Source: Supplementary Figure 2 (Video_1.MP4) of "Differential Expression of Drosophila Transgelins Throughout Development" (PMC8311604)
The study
Transgelins are actin-binding proteins, and Drosophila has three (Mp20, CG5023 and Chd64). The authors tag each one fluorescently, under its own regulatory sequences, and map where and when the proteins are found from embryo to adult.

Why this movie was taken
It is part of the description of CG5023 in the living embryo. One panel shows a whole live embryo in lateral view carrying CG5023 tagged with sfGFP (a genomic fosmid transgene). Green reports the tagged CG5023 protein; there is no second marker. Other embryo figures in the paper are anterior left, dorsal up; this is not stated for the movie. The methods describe live confocal stacks of 12 sections 2 µm apart, taken every 5 min for 2-3 h, with individual focal planes selected for each time point and played at 12 frames/s. The file has about 89 distinct frames, more than this would give, so the real interval and duration are unsure. The exact stage is not given, and no clock or scale bar is visible in the frames supplied.

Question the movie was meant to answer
Where is CG5023 found in the living embryo, and how do its level and distribution change over time?

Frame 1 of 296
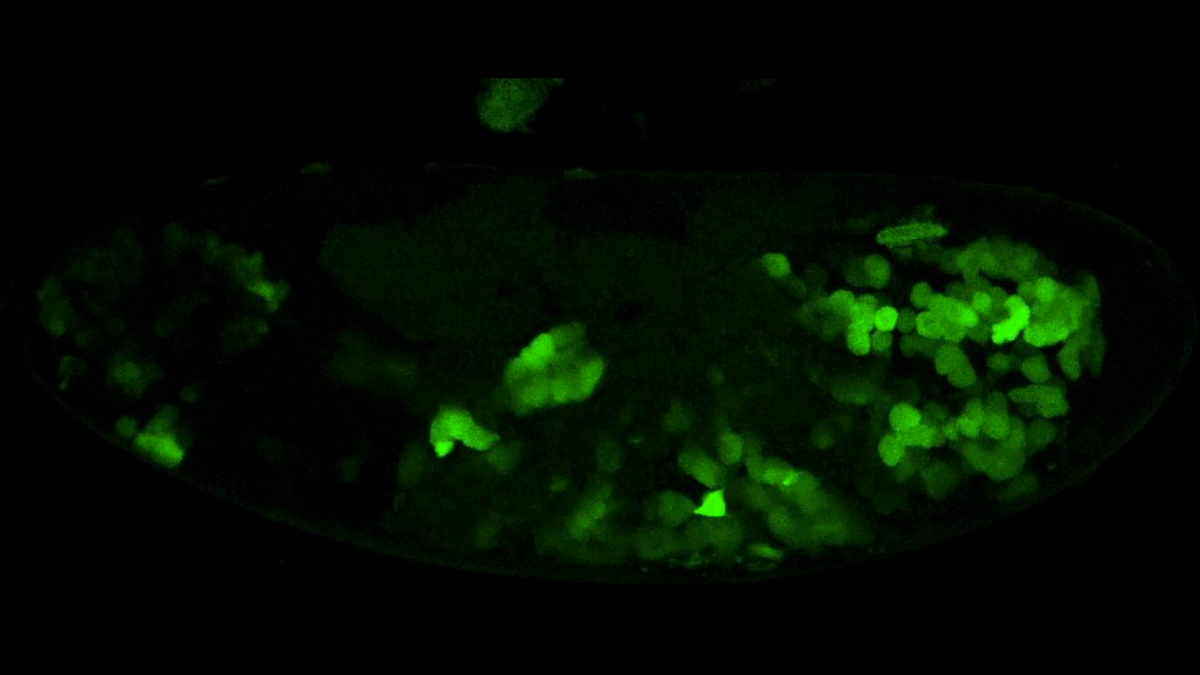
This is a living Drosophila embryo in side view, probably head to the left, making the transgelin CG5023 tagged with sfGFP from a genomic fosmid, so signal marks where the protein accumulates under its own regulation. Transgelins bind actin filaments and, in other systems, help stabilise them in contractile or shape-changing cells. During embryogenesis, mesoderm gives rise to body-wall and gut muscle, heart, fat body and blood cells, and the movie asks which cells make CG5023, when, and how strongly.

At the start, CG5023 is already patchy. Many rounded cells carry it in the posterior, some packed together and some loose. Weaker groups occupy the head, and broader, elongated or clustered cells line the ventral flank and mid-trunk. The protein fills these cells diffusely, without visible fibres, which suggests a largely cytoplasmic pool. Neighbours differ sharply in level, and one angular ventral cell greatly exceeds those around it, so accumulation is not synchronous. The faint, uniform central territory probably reflects yolk autofluorescence or low background.

Without a second marker, identity is uncertain. The flank groups may be developing muscle and the rounded cells myoblasts, fat-body precursors or blood cells; fusion, elongation or migration would help separate these. Selected focal planes may also hide expressing cells lying deeper or shallower.

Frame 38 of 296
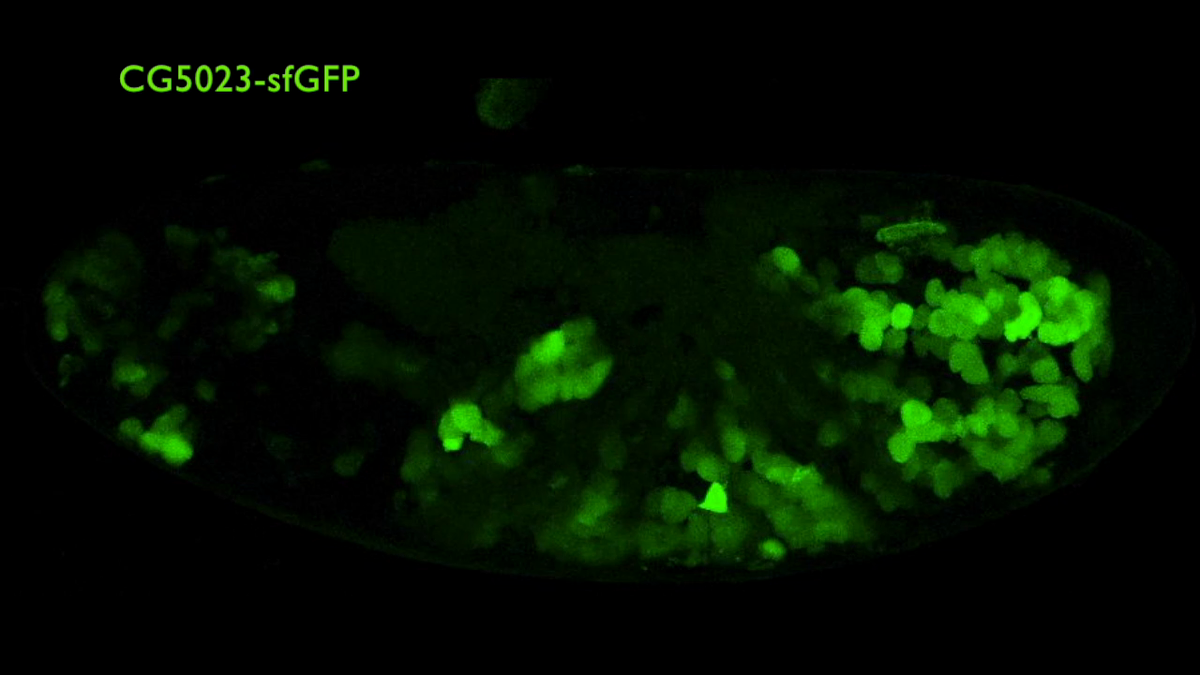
The embryo keeps the same CG5023-producing cells while the protein rises in many of them. The largest gain is in the posterior group, by roughly a quarter, where several rounded cells next to the brightest one, and one of a ventral pair, now stand out more from their neighbours. The ventral trunk gains nearly as much in proportion and the weak head cells somewhat more, whereas the mid-trunk cluster hardly changes. Continued synthesis of a stable protein would do this, although a small change in focus could contribute. The signal still fills cells diffusely, with no visible fibres.

Internal tissues also shift toward the posterior while the embryo's outline stays put, and they do so unequally: posterior cells move about 1% of the embryo's length, mid-trunk and head cells somewhat less, and the angular ventral cell hardly at all. The tissue is therefore deforming inside the eggshell, more than drifting as a block. Posterior cells largely keep their neighbours, and I see no clear fusion, division or dispersal. That weakens, without excluding, the idea that most are roaming blood cells; myoblasts or fat-body precursors remain possible. The angular ventral cell changes outline slightly but stays exceptionally rich in CG5023.

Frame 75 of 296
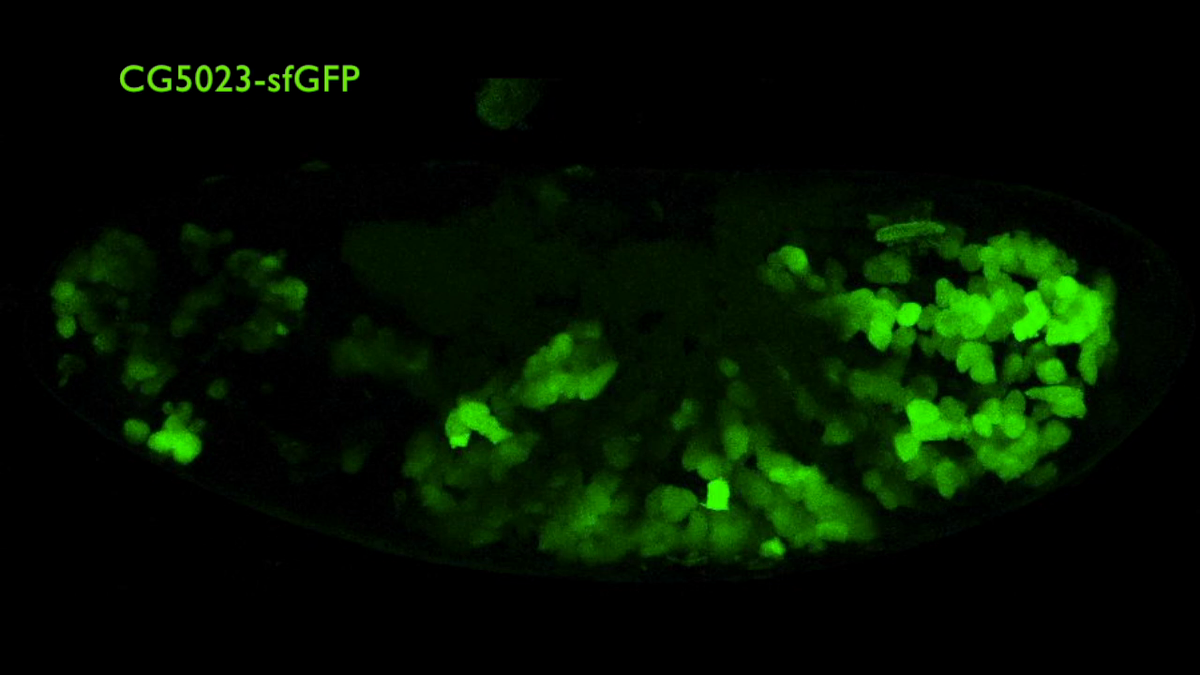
CG5023 keeps accumulating in cells that already had it, in the ventral trunk about as fast as in the posterior. In the posterior, the brightest cells and many dimmer neighbours all gain, and several head cells also stand out more. Continued synthesis of a stable protein fits this, though focus may account for some newly distinct head cells. Neighbours still differ sharply across clean boundaries. Since myoblast fusion would probably let a diffuse protein mix, most of these cells seem to keep separate cytoplasms for now.

The uneven backward shift continues, but its pattern changes: posterior cells slow down, while the head group and the front of the yolk-like territory now move as far as they do or farther. The ventral trunk stays almost fixed. Such graded, changing movement points to deformation along the body axis, perhaps involving early head involution, more than simple drift. The mid-trunk cluster flattens and its internal differences soften, through cell rearrangement or a changed optical section. The very bright ventral cell changes from wedge-like to blockier almost in place, so it remodels its shape without migrating. No fibres are visible.

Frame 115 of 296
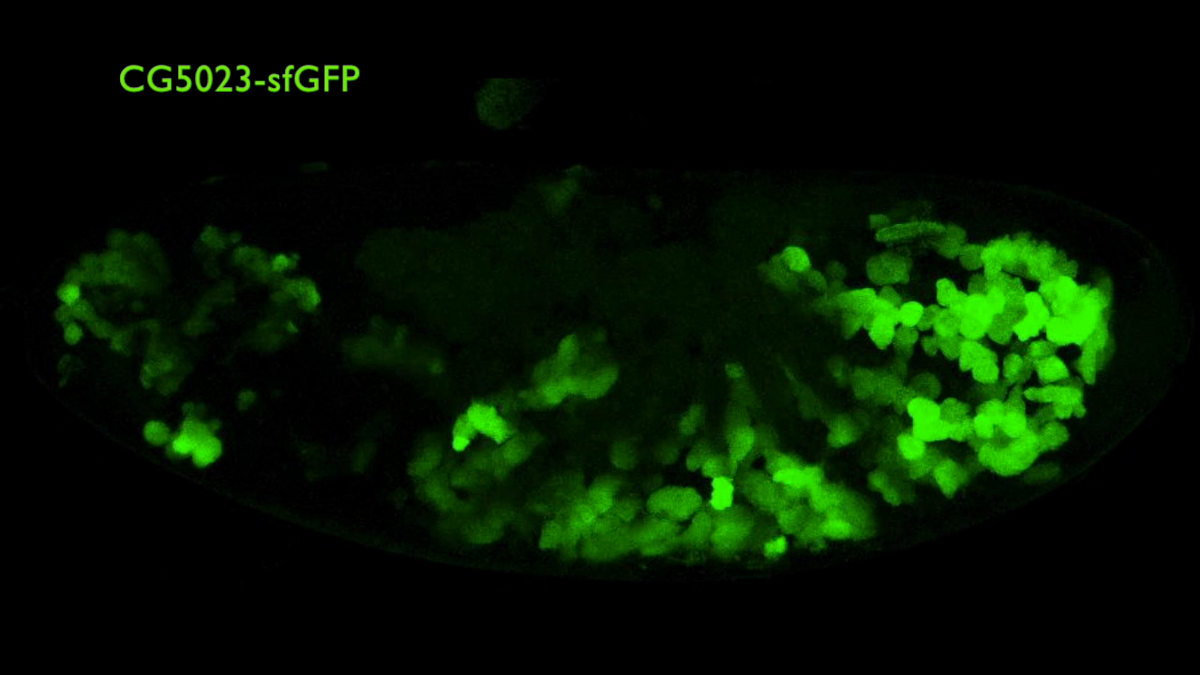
Columns of trunk cells pointing to the dorsal side are now joining into narrow, tapering streaks of CG5023. In the clearest one, a rounded cell at the dorsal end and a brighter cell at the ventral end were already in place, and the dim stretch between them fills while the end cell stays where it was. This is oriented organisation without visible elongation: faint myotubes, or rows of myoblasts along them, are loading protein, although cells entering the focal plane could look the same.

The ventral trunk now gains faster than the posterior. Posterior build-up is clearest in the ring-like ventral group, where dim cells approach the level of bright neighbours and their borders become harder to see. Fusion and cytoplasmic mixing could do this, but so could independent synthesis or display saturation. A dimmer cell wedged among bright ones keeps sharp edges, so mixing is not general.

The head groups keep moving backward while posterior cells have almost stopped, supporting deformation of the embryo over drift. The very bright ventral cell becomes narrower and waisted but does not visibly separate. The mid-trunk cluster dims, perhaps because it is leaving focus.

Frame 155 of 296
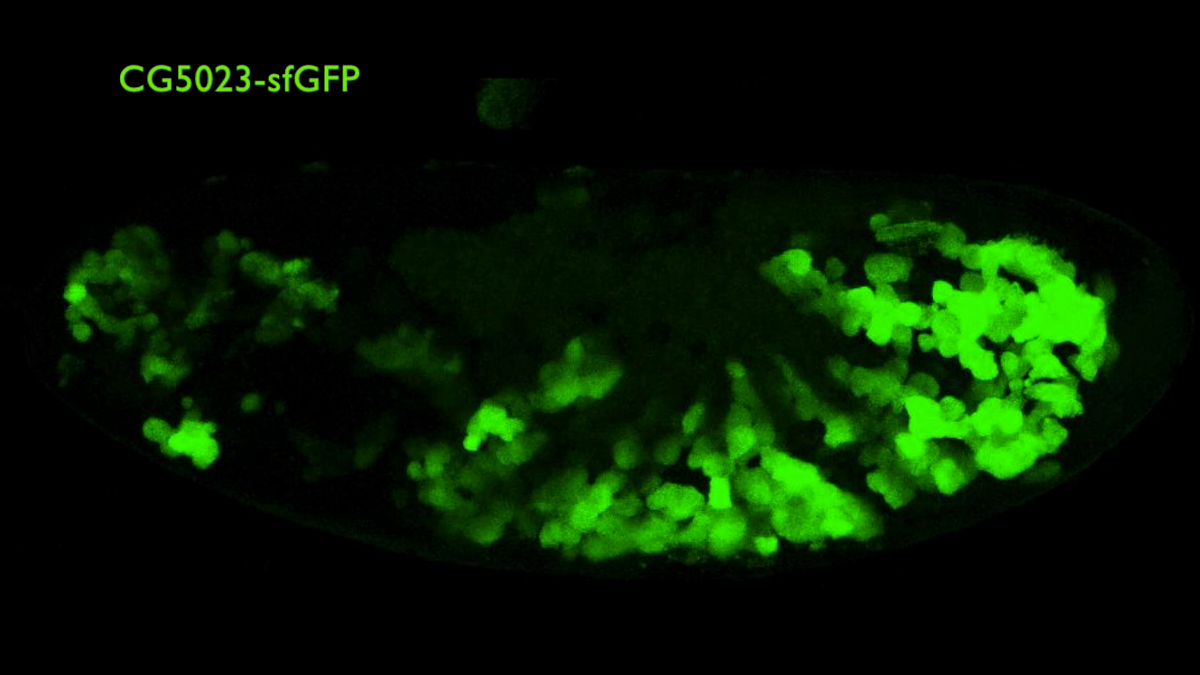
The ventral trunk, probably mesoderm, is now gaining CG5023 clearly faster than the posterior, whose brightest cells are nearing the limit of the display. The ventral group just behind the very bright cell gains most: its separate cells gradually become one nearly uniform, obliquely aligned mass. That cell now stands out less because its neighbours are catching up, which supports staggered accumulation rather than a unique cell type.

The tapering trunk columns persist as a fan of parallel, dorsally pointing processes and become better filled with protein. Their persistence strengthens the young-myotube reading, but they lengthen little, so active extension remains unproven. Posterior borders also vanish between bright cells. Myoblast fusion may contribute, but saturation hides the membranes, and dimmer cells beside them still keep distinct levels.

Head cells and the front edge of the central yolk-like territory both shift backward while the posterior stays almost fixed. Internal tissues therefore seem to share the deformation, making head involution alone an incomplete explanation. The rear head cells also draw out into an elongated row as they move, as pharyngeal muscle precursors might. No fibres are resolved.

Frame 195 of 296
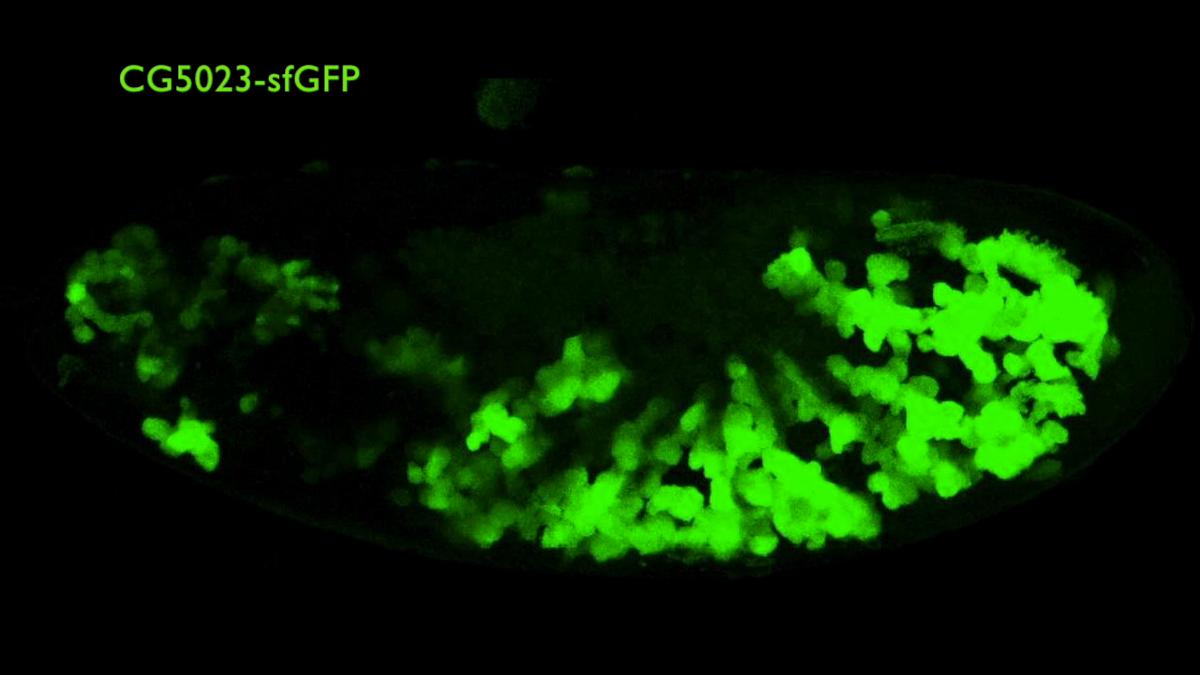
CG5023 now rises fastest, relative to its starting level, in the dorsally pointing processes and mid-trunk cluster, and continues to climb in the ventral group. The head gains little and the posterior is too close to display saturation to judge. The trunk is catching up, consistent with staggered mesodermal differentiation.

The very bright ventral cell and its dorsal neighbour lose their border and form one continuous column, which persists. This looks like fusion, but the neighbour gains no more than cells on the column's ventral and posterior sides, or than a nearby cell largely set apart from it by a dark gap. Such parallel gains argue for each cell making its own protein and reaching the display limit, because cytoplasmic mixing should favour fusing partners. The bright cell has been at that limit throughout, so dilution by a partner could not be seen.

The processes fill with protein, and more become visible toward the head, yet established tips hardly advance. Their growing visibility therefore probably reflects accumulation more than extension. Head cells have stopped moving backward, and the rearmost now resolve into parallel, finger-like forms. These are probably dorsal pharyngeal muscle precursors, which are known to move backward and dorsally around the pharynx as they fuse (PMC4256407). CG5023 remains diffuse, without resolved fibres.

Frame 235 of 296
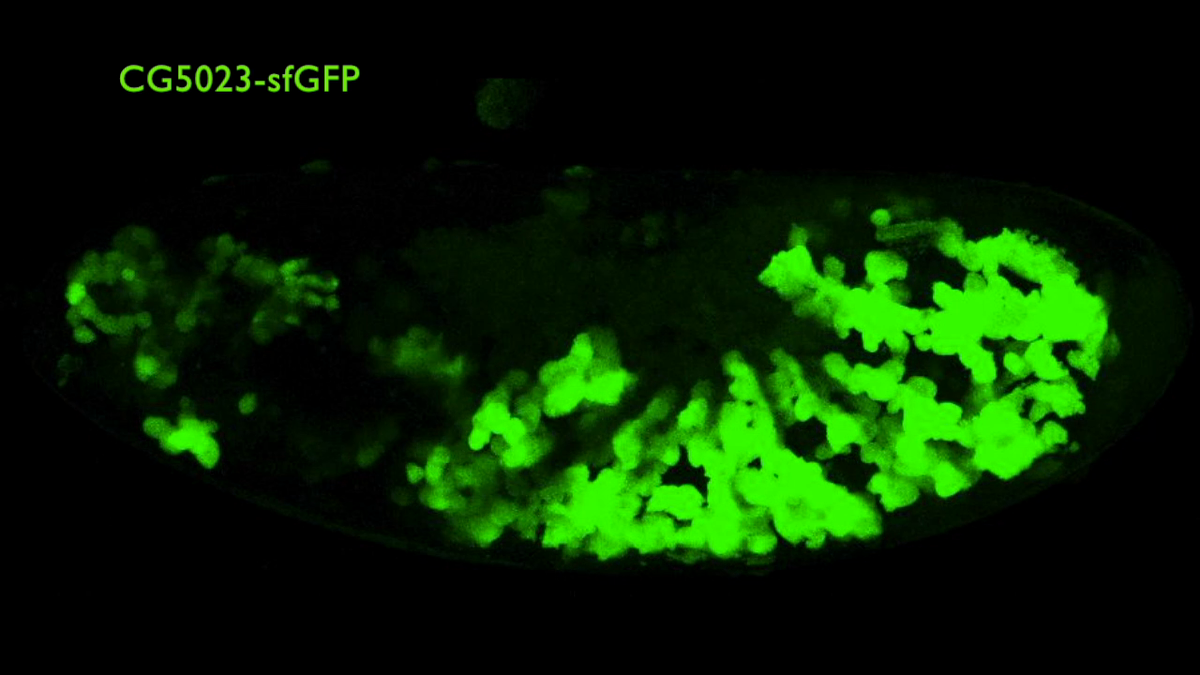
The trunk cells keep building up CG5023 with little movement, so this interval is mostly protein accumulation within an established pattern. The gain is gradual and clearest in the mid-trunk cluster and in the dorsally pointing processes toward the head, while head cells change little. Process tips hardly advance, so if these are young myotubes, they are filling with protein rather than visibly growing.

The rounded cell behind the bright ventral column loses most of its dim rim and border as the whole neighbourhood reaches the display limit. Cells on every side now look alike, including one largely set apart by a dark gap, so lost borders there say little about fusion, although late fusion remains possible. In the mid-trunk cluster, a dorsal cell stays dimmer than those it touches, so it probably keeps a separate cytoplasm.

Dark gaps among the trunk cells persist almost unchanged, suggesting that cells there, if present in this plane, make little CG5023. No fibres are resolved.

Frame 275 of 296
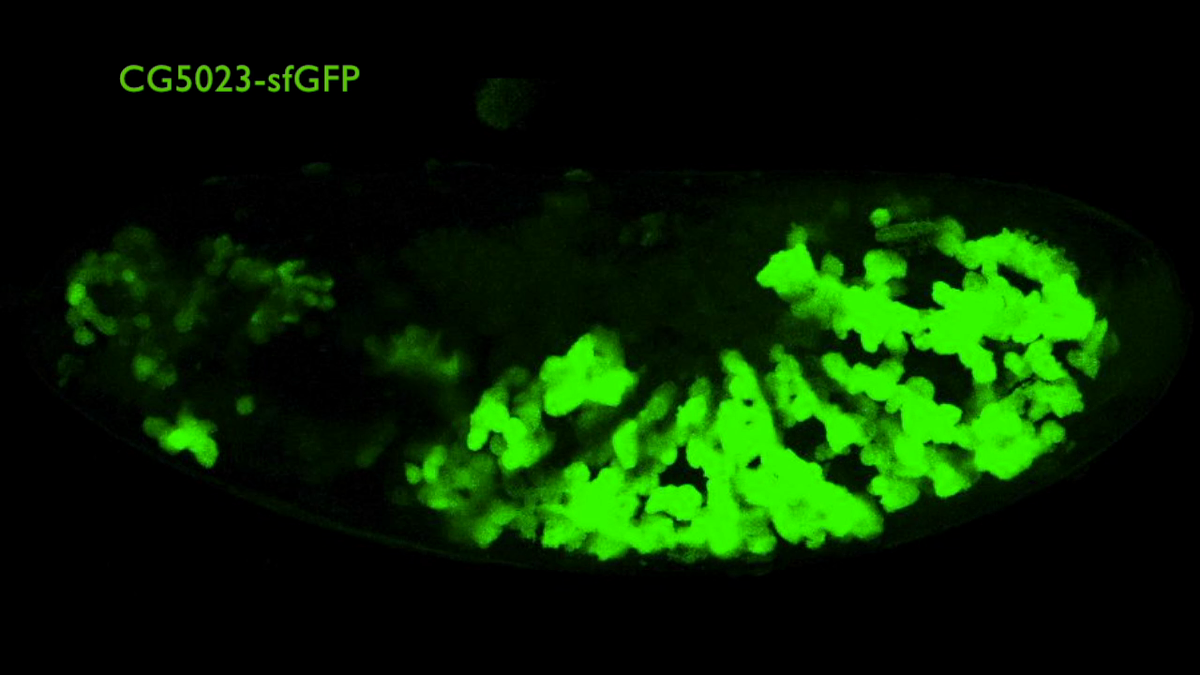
The CG5023 pattern is now close to a plateau in what can be measured in the trunk: the same cells hold the protein, with only small gains. One of the dorsally pointing processes toward the head fills a little more, and dimmer material capping another brightens, so their outlines creep dorsally by less than a cell's length. These cells are therefore still loading protein rather than clearly extending, or the interval is too short to show growth.

At the posterior end, the dorsal part of the group draws toward the head by about 1% of the embryo's length. An elongated cell at its margin stays behind, and a gap opens between them, so cells there rearrange or leave the focal plane. Narrow dark clefts also become clearer between strongly labelled cells. At least some cells in the nearly saturated mass therefore remain separate, so vanished borders elsewhere are weak evidence for fusion. The dorsal cell of the mid-trunk cluster also stays dimmer than its neighbours.

Many head cells fade while the trunk holds its level, so this is not a general loss of light. They also blur, and faint haze rises between them, which suggests the head is shifting relative to the focal plane; protein loss there cannot be excluded. No fibres are resolved.

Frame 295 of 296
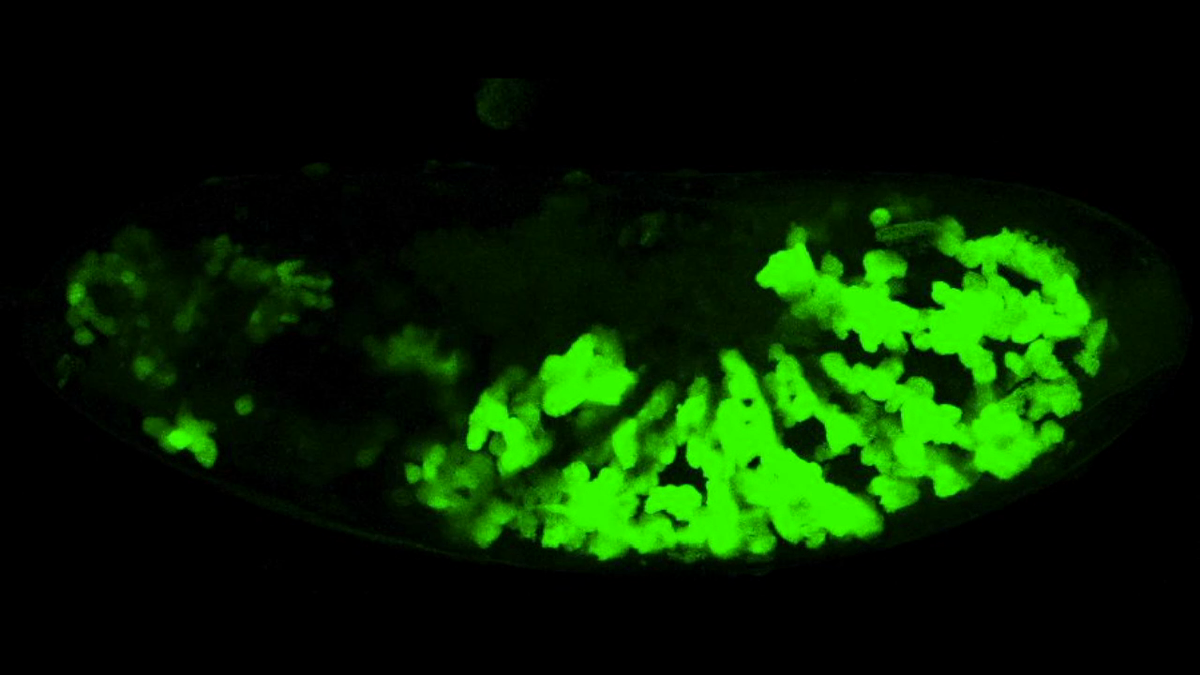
The trunk holds its CG5023 pattern almost unchanged to the end: the same cells remain loaded, and the dorsally pointing processes neither extend nor retract. The dorsal part of the posterior group draws slightly farther toward the head, widening the gap to the elongated cell at its margin, while its clefts persist, so separate cells endure within the brightest tissue. The display is close to saturation there, so a continuing rise could go unseen.

Many head cells continue to fade, and the posterior dims very slightly, while ventral cells and the processes do not. The head cells again lose sharpness as they dim, so movement relative to the focal plane explains this more readily than loss of CG5023 or bleaching, but the movie cannot decide.

Across the movie, CG5023 starts highest in posterior cells and one ventral cell. Posterior and ventral trunk cells rise together from the beginning, the ventral trunk then gains faster, and the mid-trunk cluster and dorsally pointing processes load later. The head gains early but stays much weaker. This fits staggered differentiation, probably of muscle-forming mesoderm, but cell identity and fusion remain unproven without a second marker. The protein stays mostly diffuse, so binding to actin filaments cannot be judged here.

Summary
CG5023, a presumed actin-binding transgelin, accumulates at staggered times in what is probably muscle-forming mesoderm of the embryo. At frame 1 it is strongest in rounded posterior cells, one angular ventral cell and a few trunk groups, weaker in the head, with sharp differences between neighbours. By frame 75 posterior and ventral trunk cells have both gained about half again. The ventral trunk then rises faster, and tapering, dorsally pointing processes appear above it by frame 155. From 155 to 235 these processes and the mid-trunk cluster load fastest. The head more than doubles its weak signal by 155, stays level to 235, then fades and blurs while the trunk holds, probably a focus effect. After 235 the trunk pattern barely changes, though display saturation could hide further gain. Continued synthesis of a stable protein explains the rise best. Meanwhile, internal tissues shift backward unevenly: posterior cells until about frame 75, head cells until about 155, and the front of the yolk-like territory slightly longer, whereas ventral trunk cells hardly move. No fibres are resolved, so actin binding cannot be judged. Real times are unknown.

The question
The movie answers partly. CG5023 lies in discrete posterior, ventral and mid-trunk groups and, more weakly, in the head, within a largely unlabelled embryo (frames 1 and 295). Its level rises overall: posterior and ventral trunk cells together at first (1 to 75), then the ventral trunk faster (75 to 195), and the dorsally pointing processes and mid-trunk cluster late (155 to 275). Within cells it looks diffuse. The distribution broadens mainly because dim cells fill, with some shape change and tissue movement. The trunk pattern suits developing body-wall muscle, but without a second marker neither cell type nor fusion is established. Saturation, selected focal planes and uncertain timing prevent measurement of rates or a true plateau.

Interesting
First, neighbouring cells differ sharply in CG5023 early and become nearly uniform by frame 235. Fusion could mix their cytoplasm, but around the brightest ventral cell its neighbours, and one cell largely set apart by a dark gap, rise in parallel to the display limit, and clefts persist posteriorly. Independent synthesis plus saturation is the simpler reading, and my confidence in fusion is low. A membrane marker with unsaturated imaging, or a fusion mutant such as *myoblast city*, would test it.

Second, the clearest dorsally pointing process forms between end cells that are already in place at frame 1; the space between them fills by frame 155, and later the tip advances by less than a cell's length. CG5023 may load into young myotubes, or rows of myoblasts along them, that are already laid out. In other work, lateral transverse myotubes do elongate, with dorsal tips bearing filopodia (PMC6127725). My confidence is high for filling but moderate for muscle identity. Co-imaging with Mef2 and a membrane reporter in full stacks would test it.

Third, the rear head group moves backward, draws out into a row by frame 155 and resolves into parallel fingers by 195. Dorsal pharyngeal muscle precursors are known to move backward and dorsally as they fuse (PMC4256407), so these may be the same cells, with weaker CG5023 than the trunk. My confidence is moderate for the rearrangement and low for identity, because focus also changes. Tracking them in full stacks with a muscle marker would test it.

